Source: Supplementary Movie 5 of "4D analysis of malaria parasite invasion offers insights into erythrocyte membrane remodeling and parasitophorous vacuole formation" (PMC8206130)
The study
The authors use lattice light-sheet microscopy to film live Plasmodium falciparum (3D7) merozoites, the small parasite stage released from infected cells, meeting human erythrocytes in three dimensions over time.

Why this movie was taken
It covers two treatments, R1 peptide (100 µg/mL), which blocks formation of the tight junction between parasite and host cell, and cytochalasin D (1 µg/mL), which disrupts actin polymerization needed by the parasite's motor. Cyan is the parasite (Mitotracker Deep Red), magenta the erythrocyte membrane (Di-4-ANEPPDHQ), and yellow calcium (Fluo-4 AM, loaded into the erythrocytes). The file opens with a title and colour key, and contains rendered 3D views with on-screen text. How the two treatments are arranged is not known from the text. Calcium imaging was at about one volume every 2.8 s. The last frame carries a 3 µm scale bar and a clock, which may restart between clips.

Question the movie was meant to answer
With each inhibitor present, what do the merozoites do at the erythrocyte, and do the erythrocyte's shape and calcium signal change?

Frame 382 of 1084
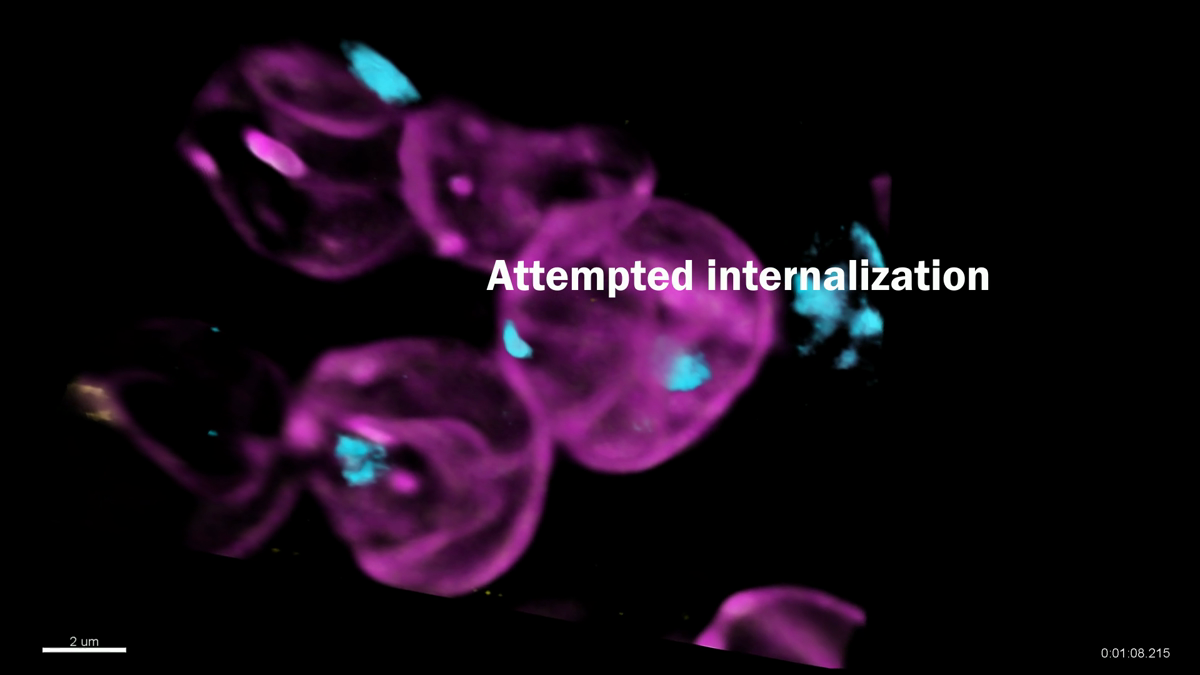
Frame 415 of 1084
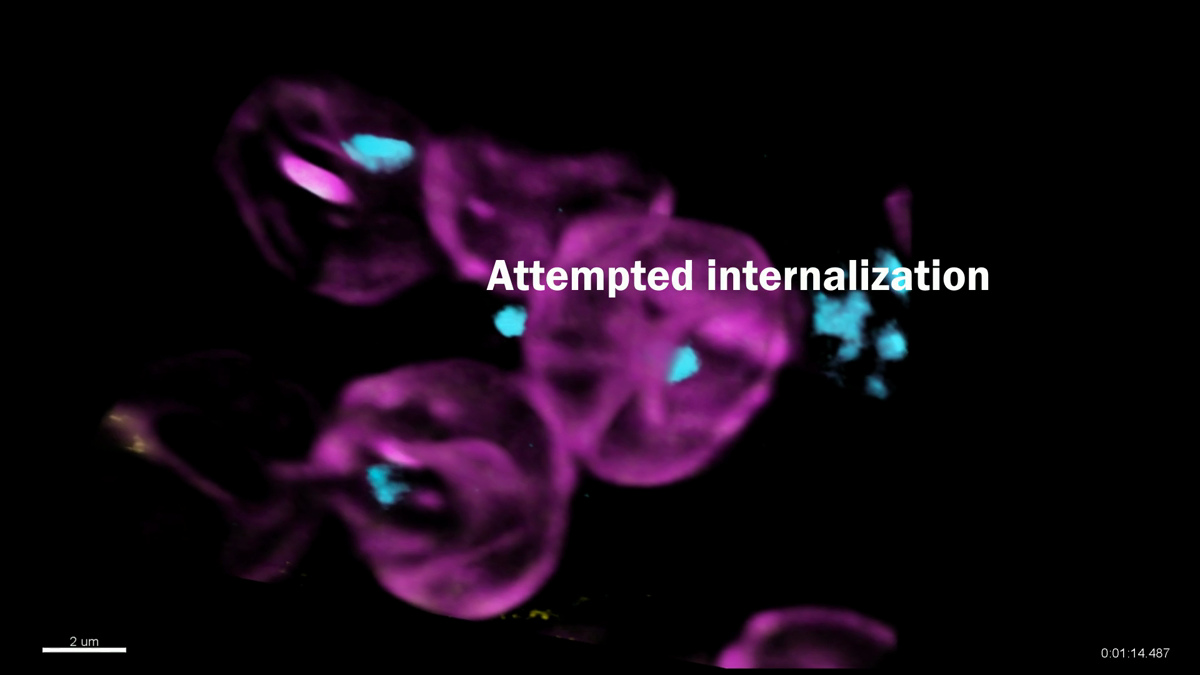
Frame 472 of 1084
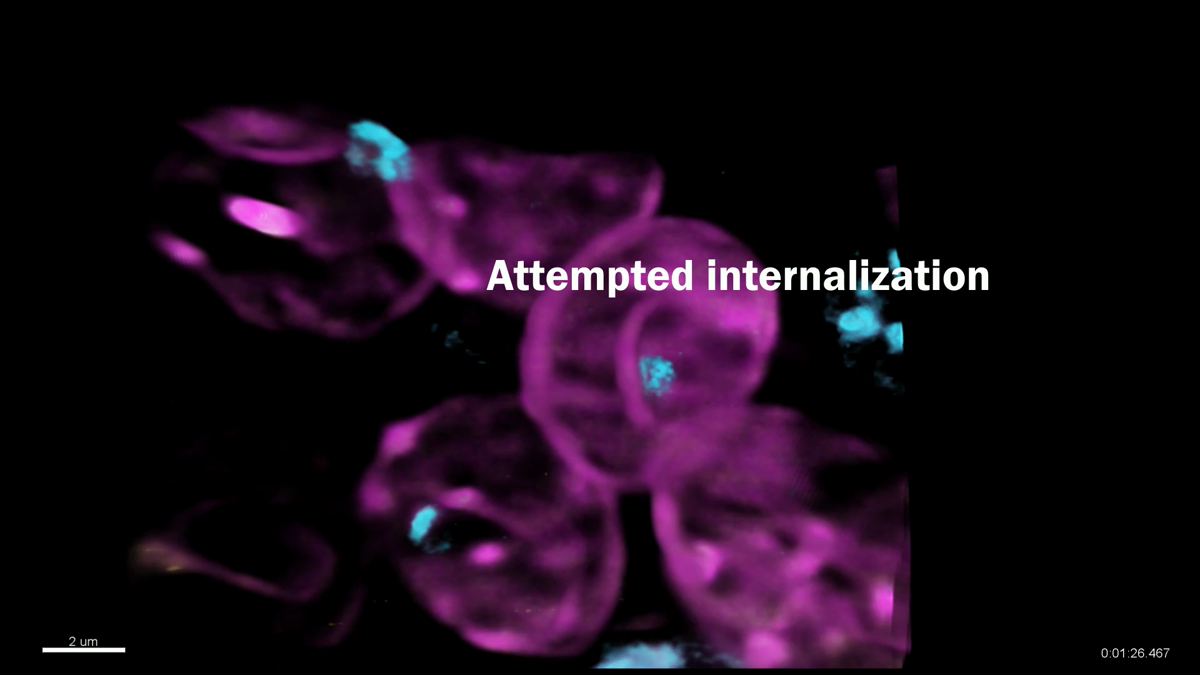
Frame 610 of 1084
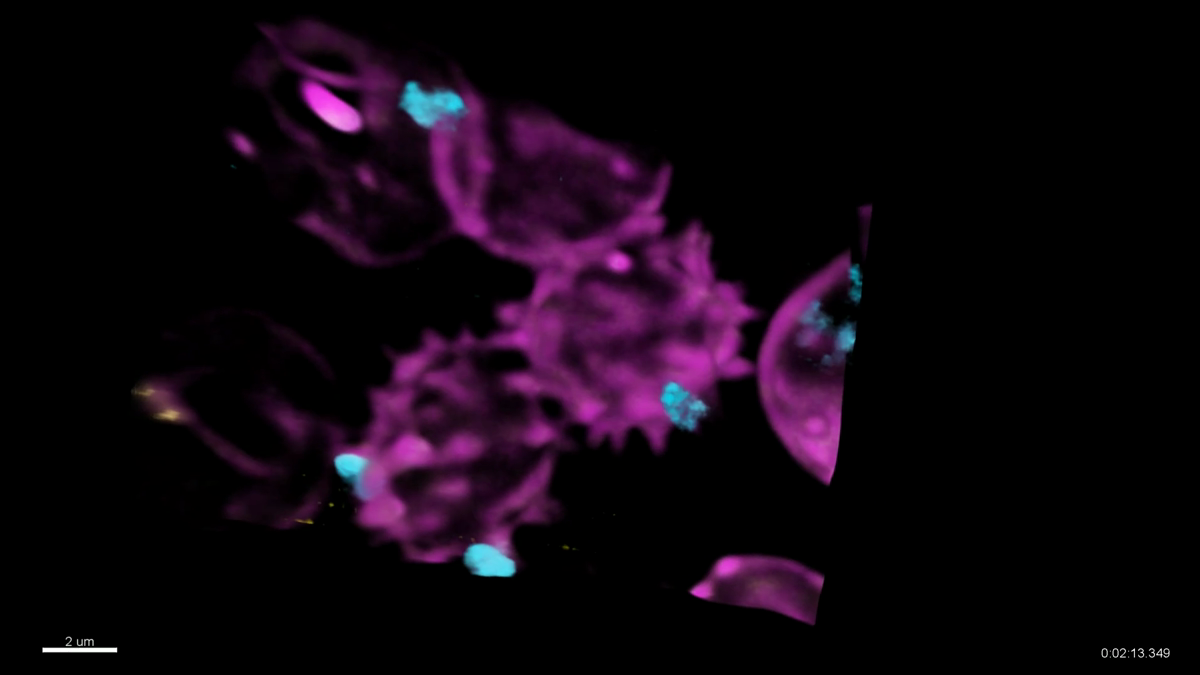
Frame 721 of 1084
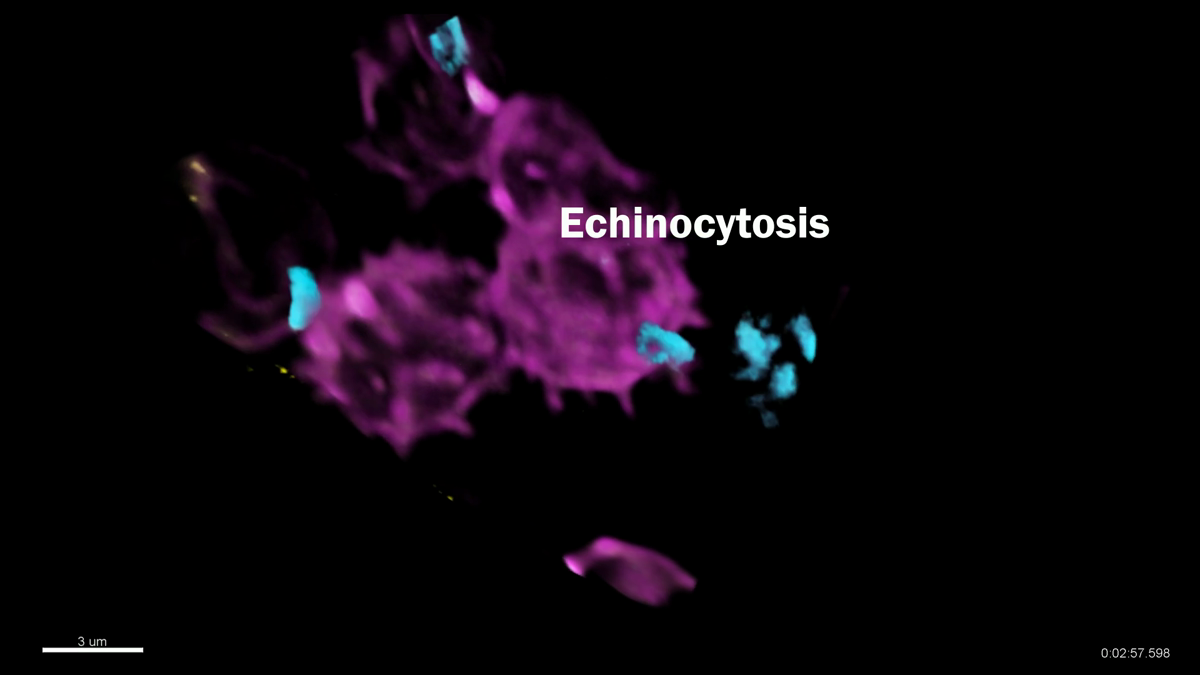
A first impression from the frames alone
The parasite nearly vanishes at the sharpest host fold, then reappears at the rim as the host crenates. Seen: the merozoite's Mitotracker signal turns speckled (472), shrinks to small faint patches beside a sharp membrane blade (496–557), then returns as a full-sized body near or at the rim once spikes cover the cell (588–650). Inference: the host may wrap the parasite almost completely and then expel it, with crenation flattening the pocket by drawing membrane into spikes. The notes infer reopening but do not link it in time to crenation. Alternatives are veiling by overlying membrane, parasite rotation, or a temporary fall in mitochondrial dye signal.

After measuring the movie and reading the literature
Blocked malaria parasite hidden by fold, then re-exposed
A malaria parasite that cannot grip its host red cell sinks into a fold, is mostly lost from view for about 25 seconds, and is seen again at the cell edge at about the time the cell begins to crumple, but this view cannot tell whether the cell truly engulfed it or a fold simply hid it.

The test that would decide this, a section through the parasite in raw 3D data over many cells, cannot be run from the movie. What follows is what one field can show.

With the AMA1-RON2 grip blocked by R1 peptide, a merozoite still indents its red cell. In this clip one lies in a deep fold, its cyan thins and nearly disappears beside a sharp blade of membrane, and a full body is later seen at the edge of a spiky cell. This is real in the rendering: 1346 clean cyan pixels at frame 447, 6 at 531, 733 at 575, 1600 at 641. Two of three host-associated merozoites followed fade and return; the third stays bright, so the channel did not fail.

The cause is untested. Partial embedding with membrane in front is my leading account. At the deepest fade 862 pixels of dim, purple-tinted signal remain; the second merozoite keeps its corrected area; and in 1 of 11 later volumes the focal parasite fades strongly at the rim, with no pocket. Against it, corrected intensity itself drops 9-fold in the focal parasite and 3.8-fold in the second, the rim fade is weaker (4.8-fold) and lasts one volume rather than about ten, and the Movie 8 comparison did not show veiling. Near-complete wrapping is therefore not excluded.

The link with crenation is also open. In the focal host the parasite is next to the rim (1:48) before clear bumps, but full signal returns after them; in the lower-left host rim arrival follows the bumps. So the order is one each way, judged by eye, and full signal follows first bumps in both.

Elsewhere, one R1 cell with slices (Movie 7, Example 2) has its parasite in an open cup at 0:57 and at the rim of an echinocyte by 1:41. Movie 8 shows an R1 parasite persisting through crenation, without a deep pocket. The strong fade is in 0 of 4 other movies opened.

The paper shows the failed attempt and the parasite outside a spiked cell (Fig. 3b, apparently this field), plots R1 membrane association rising to about 0.4 and later declining (Fig. 3d), and shows an open R1 pocket (Supplementary Fig. 3b). It does not discuss the dimming or align exit with spikes. Supplementary Fig. 5c was read only as a caption. PMC4344246 had already reported embedding without entry, and echinocytosis, under this block. The movement is in the source paper; the near-vanishing is probably, not certainly, a matter of view.

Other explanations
1. Nearly complete wrapping then expulsion, with crenation helping to open the pocket (about 17%). For: fade coincides with the sharpest fold; 9-fold corrected drop; full cyan returns after the first bumps in 2 of 2 hosts; in the lower-left host rim arrival also follows the bumps (1 of 2). Against: in the focal host rim arrival precedes clear bumps (1 of 2); focal cyan dips again at 559-567 while bumps grow; the paper finds no constricted negative-curvature rim with R1 and plots R1 wrapping at only about 0.4 of an internalised parasite on average.
2. Rotation, uneven dye or display threshold as the main cause (about 12%; probable contributor). For: crescents and holes at 461, 575, 595; the collapse at 625. Against: does not explain the magenta tint at 525-545.
3. Loss of Mitotracker signal in the channel (about 3%). Against: upper-left merozoite steady.
4. A different merozoite at the rim (about 3%). Against: traceable volume by volume at 531-581, no second free cyan body seen arriving.

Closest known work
Nearest outside the source: PMC4344246 (passages opened). Same: R1 or RON2 peptide leaves deformation like untreated, echinocytosis still occurs, and RON2-treated merozoites appear to embed in the surface without becoming rings; its top deformation score has a deeply embedded merozoite partially covered by membrane. Differs: no 3D membrane view and, in the passages read, no timing of exit against spikes.
PMC8206130 (source, opened): same event, without comment on the dimming.
PMC4184798 (passages opened): theory of wrapping; no R1 exit.
PMC5101828 and PMC7723409 (title and opening only): leads, not tested.
Left as new: only the order of rim arrival and first bumps, in 2 hosts of one field, and the two disagree.

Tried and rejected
Laplacian spike index: did not separate smooth from spiked cells (3.8-6.2 and 4.7-6.7, no step), so spike timing is by eye. Movie 8 left/right ratio as a veiling test: 0.94-2.39 with a contaminated left box; did not show veiling. G>60 mask contaminated by bright membrane; replaced. Duplicate frames collapsed to volumes. My earlier statement that the pocket-free collapse was the same size as the main fade held only for clean cyan; corrected for magenta it is 4.8-fold against 9-fold, and is narrowed here. My earlier statement that rim arrival precedes spikes holds in 1 of 2 hosts. A last brightened view of the second host was refused (budget).

